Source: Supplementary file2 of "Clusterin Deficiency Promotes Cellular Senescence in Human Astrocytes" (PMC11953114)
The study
The authors lower the glycoprotein clusterin (CLU) with siRNA in two human astrocytic lines, CCF-STTG1 astrocytoma cells and SV40-immortalized non-transformed astrocytes (INHA), and compare them with cells given non-targeting siRNA (siNC), testing growth, migration, DNA damage and mitochondria.

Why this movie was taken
To follow the growth of transfected cells live. Cells are reverse transfected (siRNA mixture present from seeding, for 72 h) and filmed with a CytoSMART Lux2 system. Single panel, label-free, transmitted-light greyscale; no fluorescent marker. The caption does not say which line or siRNA is shown; four files would fit two lines with control or CLU siRNA, but this is an inference. The text mentions three days after transfection, without making clear whether filming covers or follows them. No clock, frame interval or scale bar is given or visible in the supplied frames.

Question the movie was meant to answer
How do cell number, shape and division change over time in this culture, for comparison with the other siRNA condition?

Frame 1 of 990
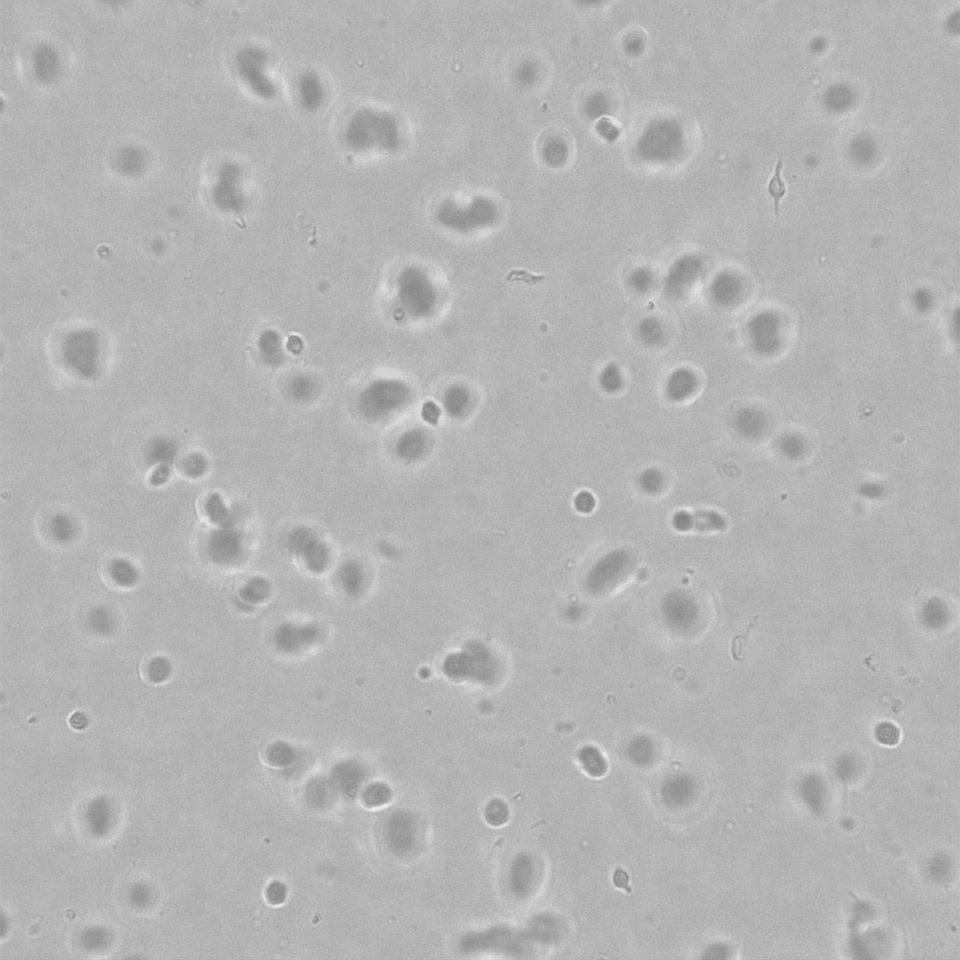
These human astrocytic cells appear to have just been seeded. Most are still rounded, many blur because they lie above the focal plane, and none has clearly begun to spread. A few slender bipolar forms are in focus on the substrate; they could be early spreaders, but loose debris or broken processes would look the same. Detached dying cells would also look round and out of focus, but so many at the outset fits a suspension still settling; whether they attach will decide it. Several cells sit in pairs or clumps, probably left from incomplete dissociation, so paired cells alone are not evidence of division.

Normally such cells bind the deposited matrix through integrins, build focal adhesions and actin-rich protrusions, flatten, migrate, and then enter the cell cycle, rounding up again at each mitosis. Reverse transfection overlays this recovery with siRNA uptake. If the siRNA targets CLU, it would destroy the mRNA for clusterin, a largely secreted chaperone linked in other work to survival and stress resistance; existing protein would decline only later. Little of the present rounding is therefore likely to reflect clusterin loss.

The experiment asks how well these sparse founders spread, survive and multiply. Neither the cell line nor the siRNA is identified, so this culture could be control or knockdown.

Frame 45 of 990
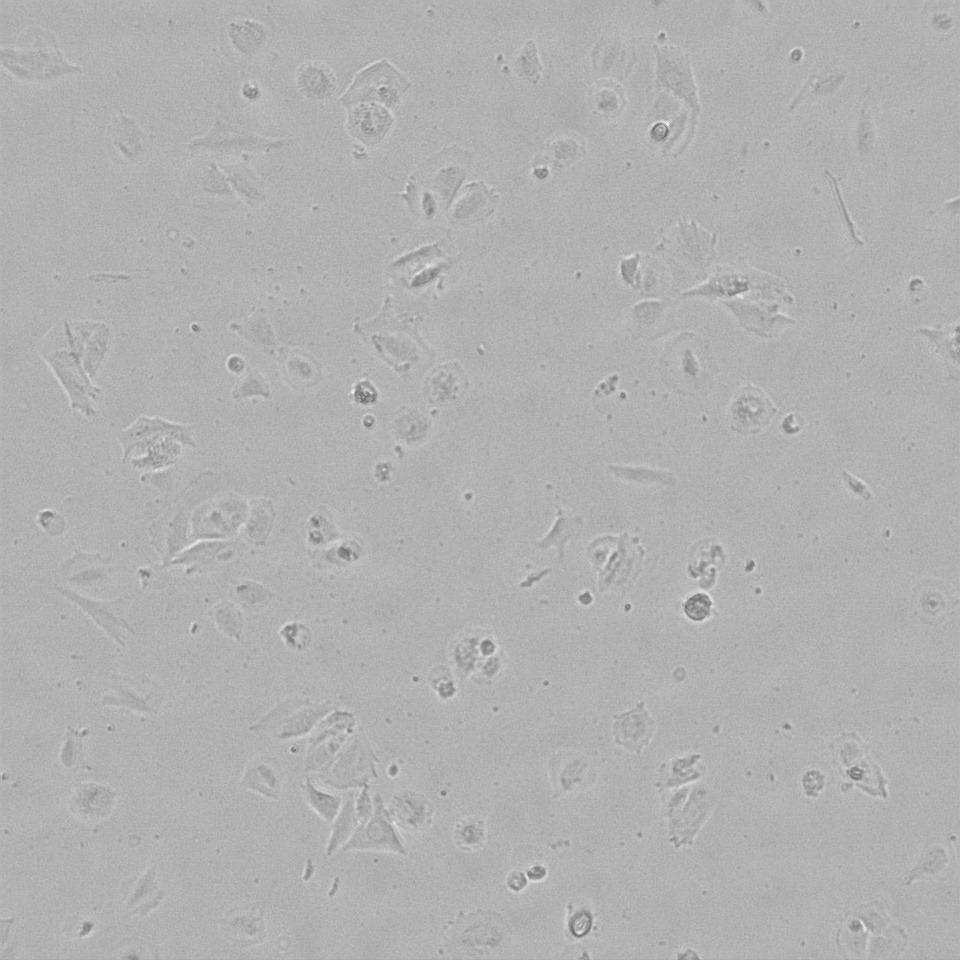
Most of the founders have attached and spread, so the blurred round cells were mainly viable cells still settling. They first flatten radially, with thin skirts around a thicker nuclear region, probably as integrin adhesions anchor actin-driven lamellipodia. Many then break symmetry into spindle, triangular or fan-shaped cells, presumably as contractile actin and microtubules establish an axis.

Several clumps open into groups of flat neighbours, showing cells present from seeding rather than new divisions; I see no clear division, so the greater cell area is not growth in number. A bright sphere perched on the lower clump stays round for nearly half the interval, then flattens within a few frames into a single cell, so a late attacher can spread very fast. A minority remain compact and dense, some perched on spread cells. They may be dying or failing to attach, and their persistence argues against brief mitotic rounding.

The slender bipolar forms seen at seeding are gone from their places, so they were probably loose material. Such vigorous spreading shows that transfection has not blocked adhesion, but does not reveal which siRNA was used.

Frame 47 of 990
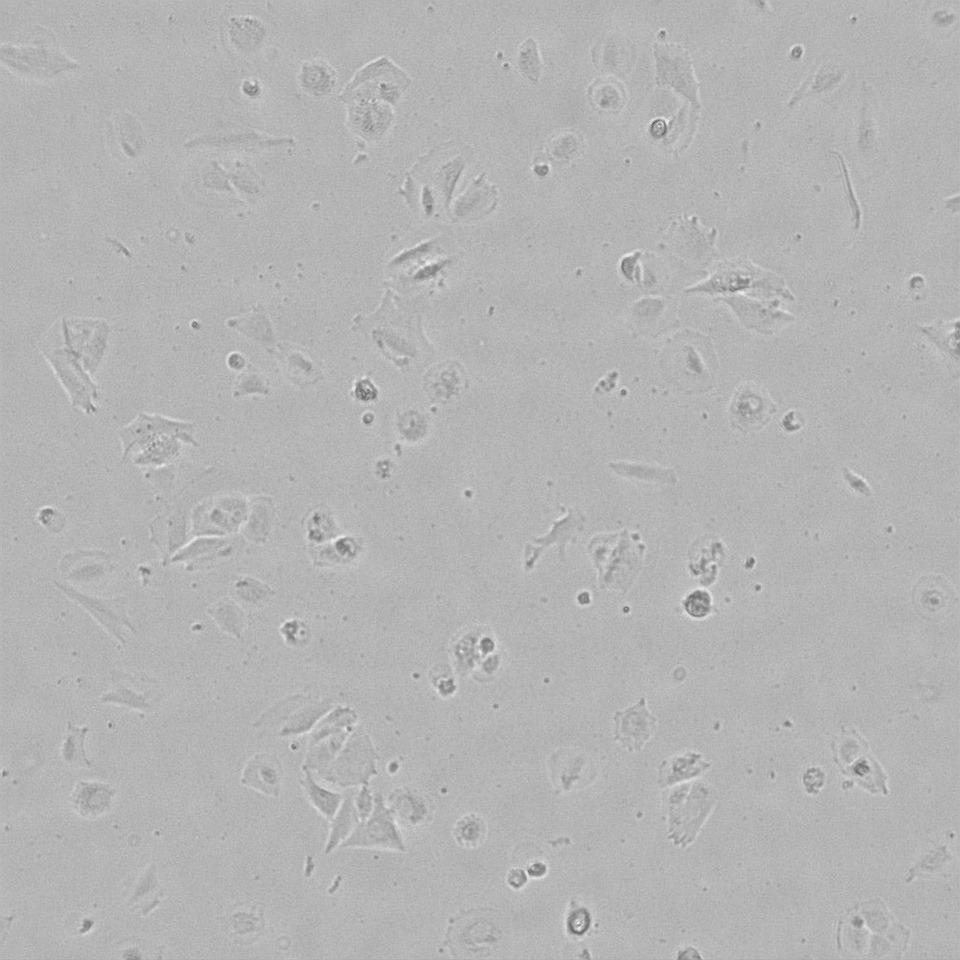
The attached cells are now remodelling their edges rather than multiplying. The clearest case is a small branched cell near the centre, which joins up with a dark fragment that lay just beyond it. The fragment has itself changed shape, standing taller and slightly broader, and now sits at the end of a continuous arm. It may be a small motile cell or a shed piece of cytoplasm that crawled or was carried into contact, touching a protrusion the branched cell sent out by actin assembly. Alternatively, the fragment was always the thick tip of a process too thin to see, or the branched cell is pulling it in. Neither traction nor uptake is shown.

Above them, a flat disc draws in its thin skirt, so spreading can be reversed, probably by cortical contraction or weak adhesion. Elsewhere, spread cells only adjust their outlines, and their neighbours stay in place, as expected when adhesions hold most of the edge. The dense round cells remain round, with none visibly spreading or dividing. This short interval shows active motility, but says nothing yet about growth or clusterin.

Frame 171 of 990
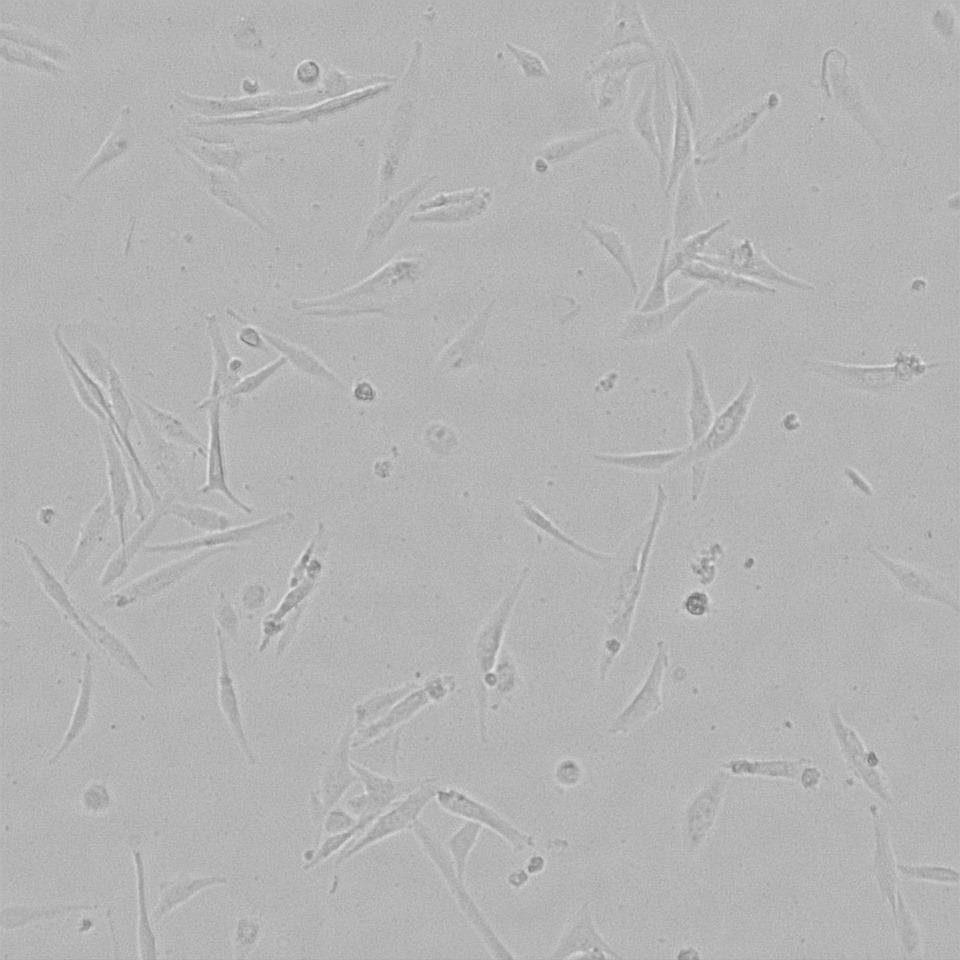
The attached cells have polarised into migrating spindles. Most flat polygons and discs have drawn out into long bipolar bodies; the change is well under way early in the interval, then mainly lengthens and repositions them. Probably microtubules stabilise the long axis while RhoA-driven actomyosin contracts the flanks, leaving protrusion and adhesion concentrated at the ends. The seeding clumps loosen as cells crawl apart, yet many neighbours stay in touch and line up in crossing chains and parallel bundles, suggesting that contact steers movement.

Several cells carry dense granules with them, attached or engulfed. I must correct my reading of the compact cells: some with dark inclusions below and left of centre have spread and elongated, so density alone did not mark death. Others stay fixed and round, and are probably dead.

I can confirm no division yet, but the first candidate has appeared: beside the upper spindles, a flat attached cell pulls in its edges and becomes a smooth sphere within the last few frames. Such quick rounding of a spread cell points to mitotic entry rather than late attachment, though detachment would also fit until it cleaves. Elongation alone does not identify the siRNA.

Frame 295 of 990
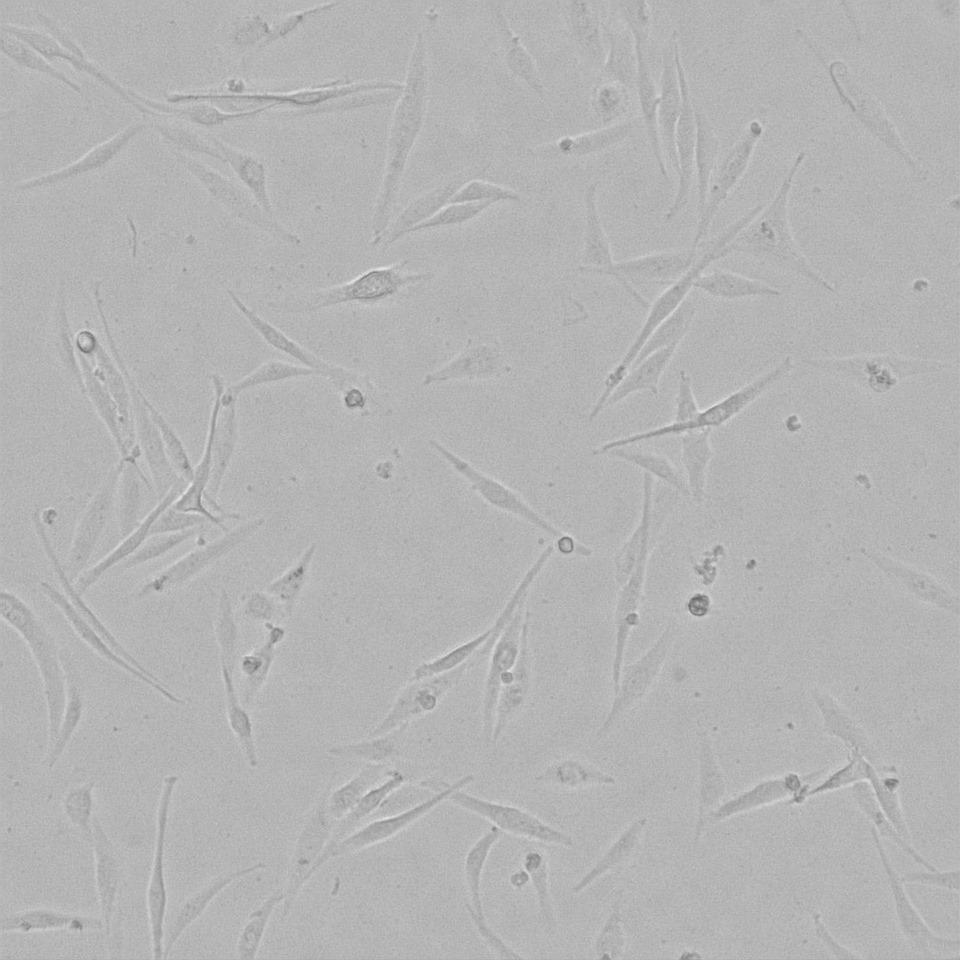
The culture has begun to divide while most cells remain motile spindles. The smooth sphere beside the upper spindles soon splits into two lobes that bleb violently, round off and flatten, one daughter crawling away as a small fan. Near the bottom a spindle shortens, rounds, furrows into two equal cells and respreads as two separate bodies. Later a spindle at the right-hand crossing rounds into a bright sphere, cleaves along its old axis and leaves two tapered daughters on either side of its neighbour. This is mitosis: adhesions are dismantled, cortical tension rises, a contractile ring divides the cell, and adhesion returns. Each cell goes from rounding to cleavage in roughly 6 to 12 frames.

Late attachers also join. A faint, flat disc in the open centre keeps its shape for about half the interval, then quickly becomes a teardrop and a long spindle, so new spindles need not be newborn cells. The slender central cell it approaches shortens instead and collapses into a dense round body, which may be retraction, early death or mitosis.

In the left bundle a spindle has just rounded up, leaving beads, and is probably entering mitosis. Granules on the far-right spindle gather over its body, probably by retrograde actin flow. Several dense round bodies stay put, supporting death.

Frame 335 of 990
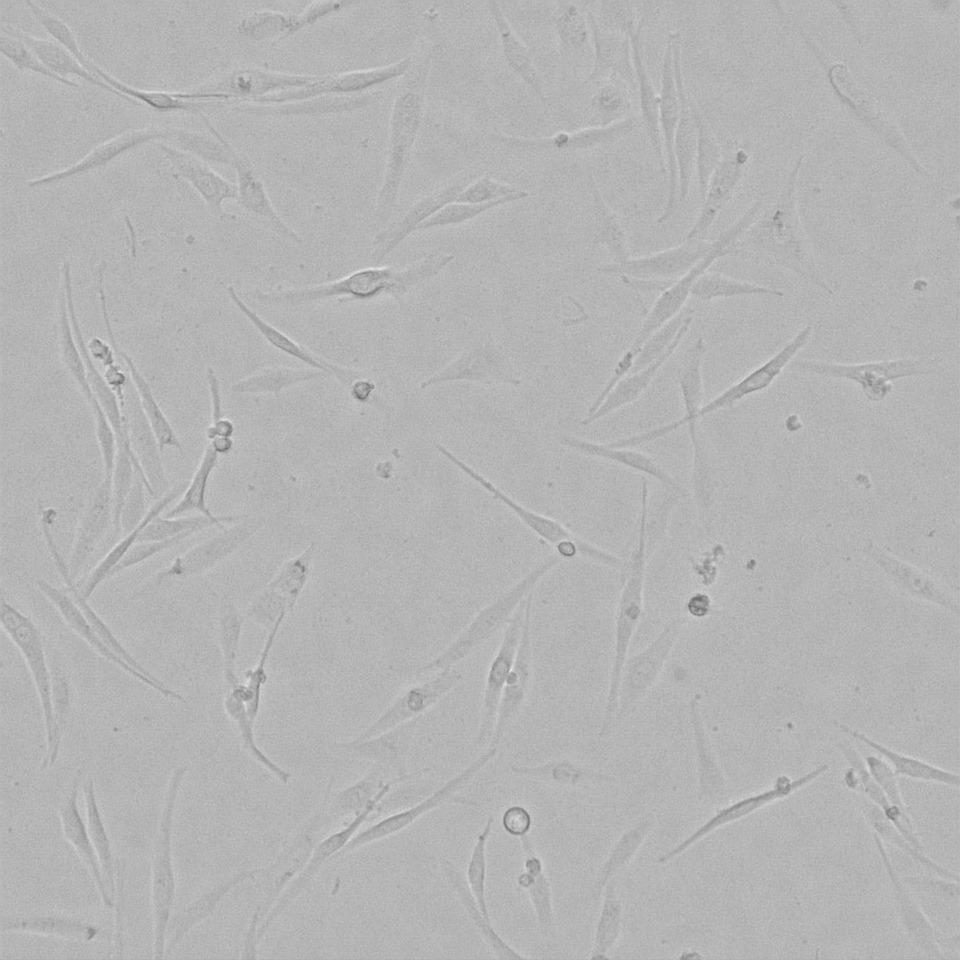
Cell division continues, now mostly in the left bundle. The sphere that had just formed there cleaves almost at once into blebbing lobes that slide down the bundle; one flattens early, while the other stays round for longer before it too spreads. Beside the branched cell, a flat spindle holds its shape for most of the interval, then quickly rounds up, leaving small beads, blebs as it cleaves, and becomes two similar round lobes, still adherent to its neighbour. Presumably CDK1-driven mitotic entry loosened its adhesions and stiffened its cortex, and an actomyosin ring then pinched it in two; the daughters have not yet respread, so apoptotic splitting is not fully excluded.

Further up that bundle, another cell rounds, then gives two knobbly clusters above a trail of beads on a thin strand. Blebbing daughters at cytokinesis or apoptotic fragmentation both fit. Near the bottom, a long spindle shortens and rounds into a smooth, bright-rimmed sphere, probably entering mitosis.

The collapsed slender cell in the centre stays round beside the neighbouring spindle's tip, far longer than these mitoses, and only now becomes oval. It has not cleaved, so contraction of a small living cell fits better than division. Without control or timing, this proliferation says nothing about clusterin.

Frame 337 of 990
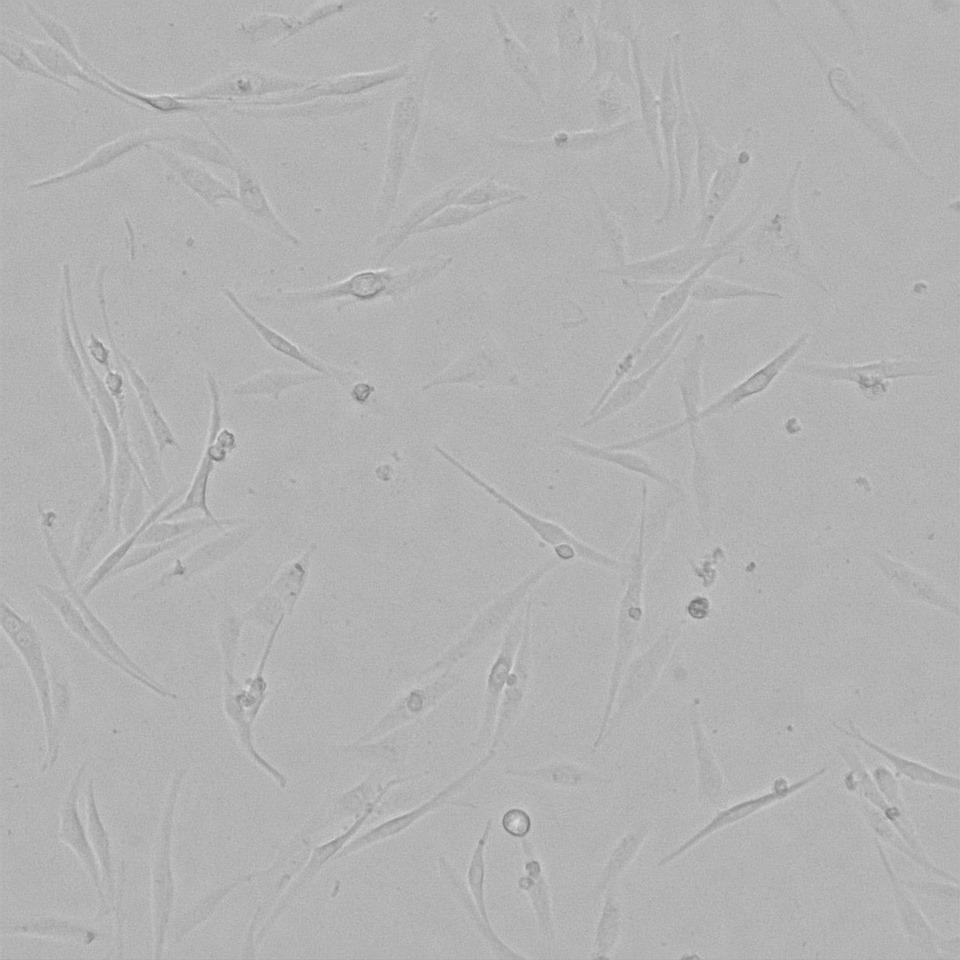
The two lobes beside the branched cell are now strongly remodelling their surfaces, but neither has respread. Smooth at first, they turn knobbly and shift against each other, while the branched cell's arm runs unbroken past them. Blebbing probably reflects contractile actomyosin pushing cytoplasm through weak spots in the cortex. Newly separated daughters can bleb as cytokinesis ends, and earlier daughters here blebbed and then spread; apoptotic cells bleb too, so flattening into two cells would settle it.

Further up the bundle, the two clusters stay separate. The upper one becomes more angular and the lower one more compact, with fewer beads on the strand between them. That would fit daughters starting to re-adhere, though shrinking fragments remain possible.

The sphere near the bottom stays round and smooth-rimmed without a furrow, compatible with a cell held in mitosis before anaphase. Elsewhere, spindles only adjust their tips and edges, and no further cell is added in so short an interval.

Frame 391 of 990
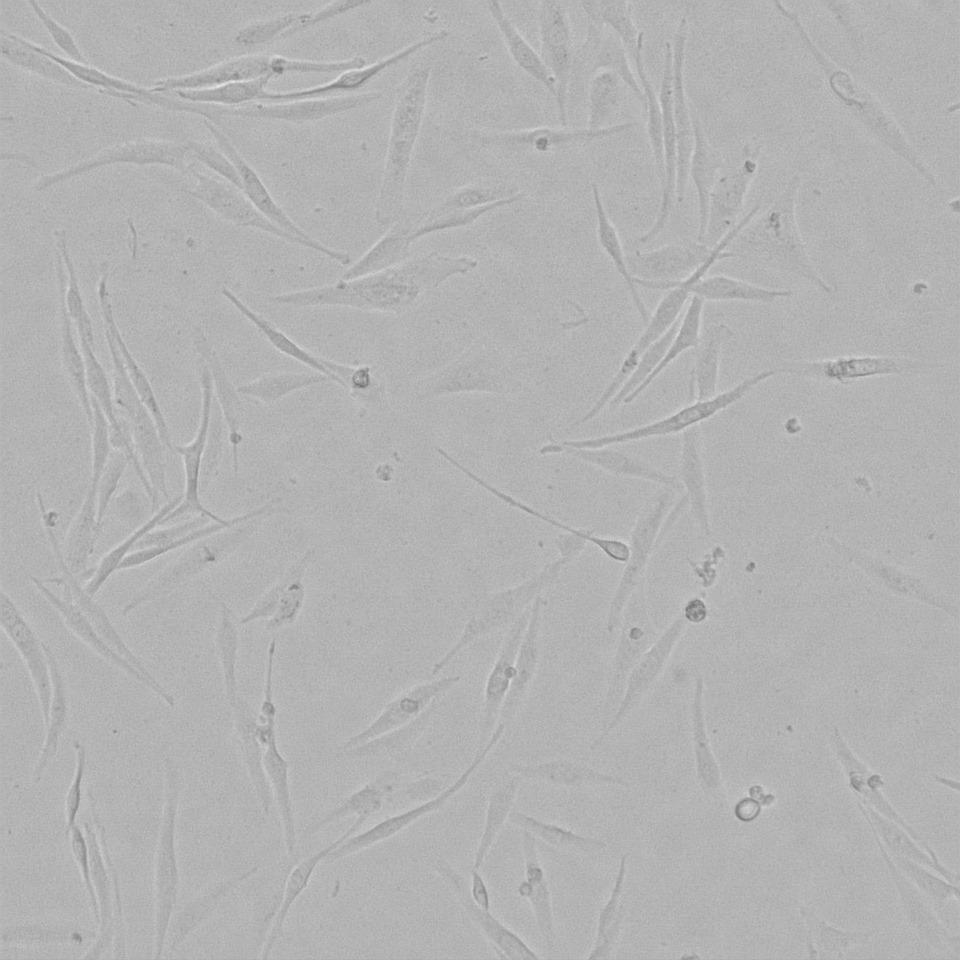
The culture is now truly proliferating. The bright-rimmed sphere near the bottom splits early into two equal round cells, which stay round briefly, then quickly flatten and draw out into separate spindles. That sequence is mitosis: after anaphase a contractile ring divides the cell, and falling CDK1 activity lets integrin adhesions and protrusions rebuild.

The knobbly lobes beside the branched cell also respread, at least one becoming a slender spindle with a carried bead, and the clusters further up that bundle flatten too. Their blebbing was therefore probably late cytokinesis, so the apoptosis I kept open now looks unlikely.

Two more probable divisions follow: a two-lobed body lower in the bundle soon flattens, and another near the lower-left edge becomes two spindles end to end. Just now the long spindle at lower right has rounded up, leaving its granules alongside, probably entering mitosis.

Rounding and respreading are brief compared with the long spindle phase. Active division does not identify the siRNA without its comparison culture.

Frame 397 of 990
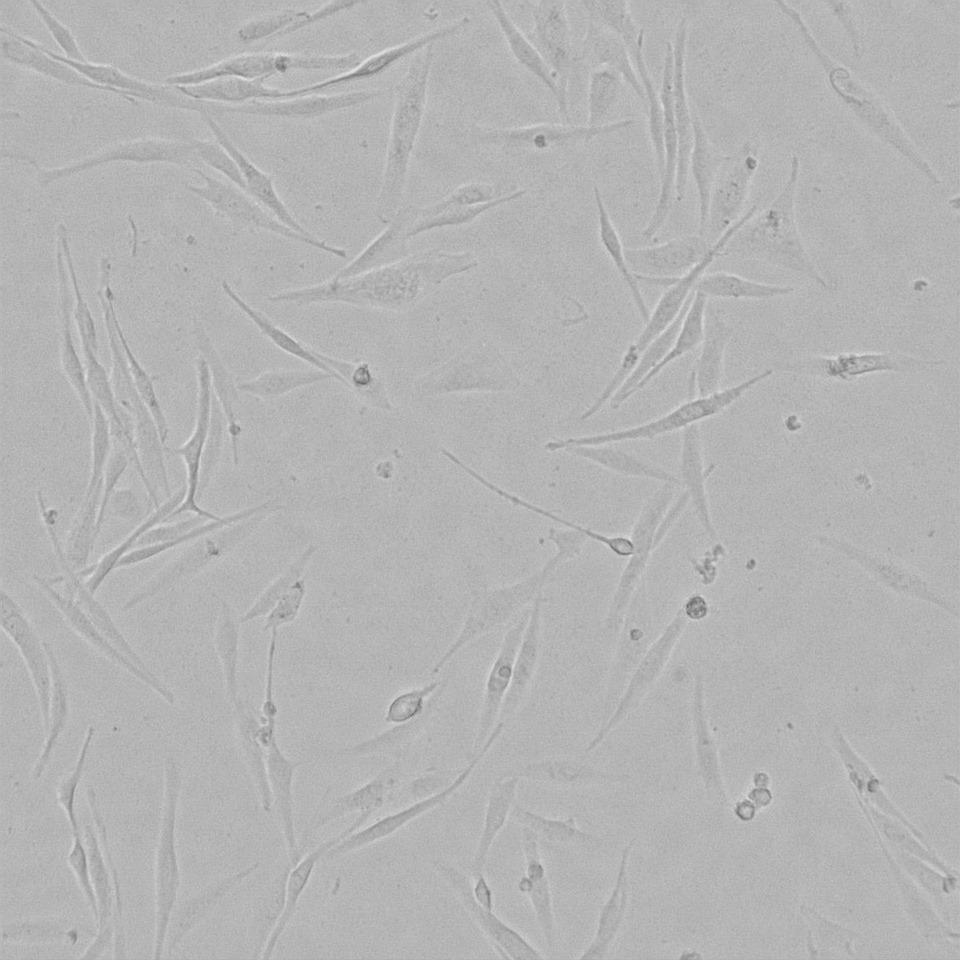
The cell that had rounded up at lower right completes division, confirming that it was in mitosis. Its single sphere becomes slightly oval, then is replaced by two smaller, similar round cells, with at least one of its old granules still against them. Elongation before the split fits anaphase, when the spindle separates the chromosomes and RhoA-driven actomyosin furrows the equator. The daughters remain round, so they have not yet rebuilt their adhesions.

Another cell, a spindle below the centre, is probably entering mitosis. It shortens slowly at first, then abruptly draws into a bright-rimmed lemon shape with a short tail still anchored, while its flat neighbour stays spread. Adhesion loss and cortical stiffening would explain this; detachment remains possible until it divides.

The paired spindles at lower left broaden and lengthen while still touching end to end, supporting their reading as respreading daughters. Most other cells only adjust their tips, showing that divisions here are scattered rather than synchronised.

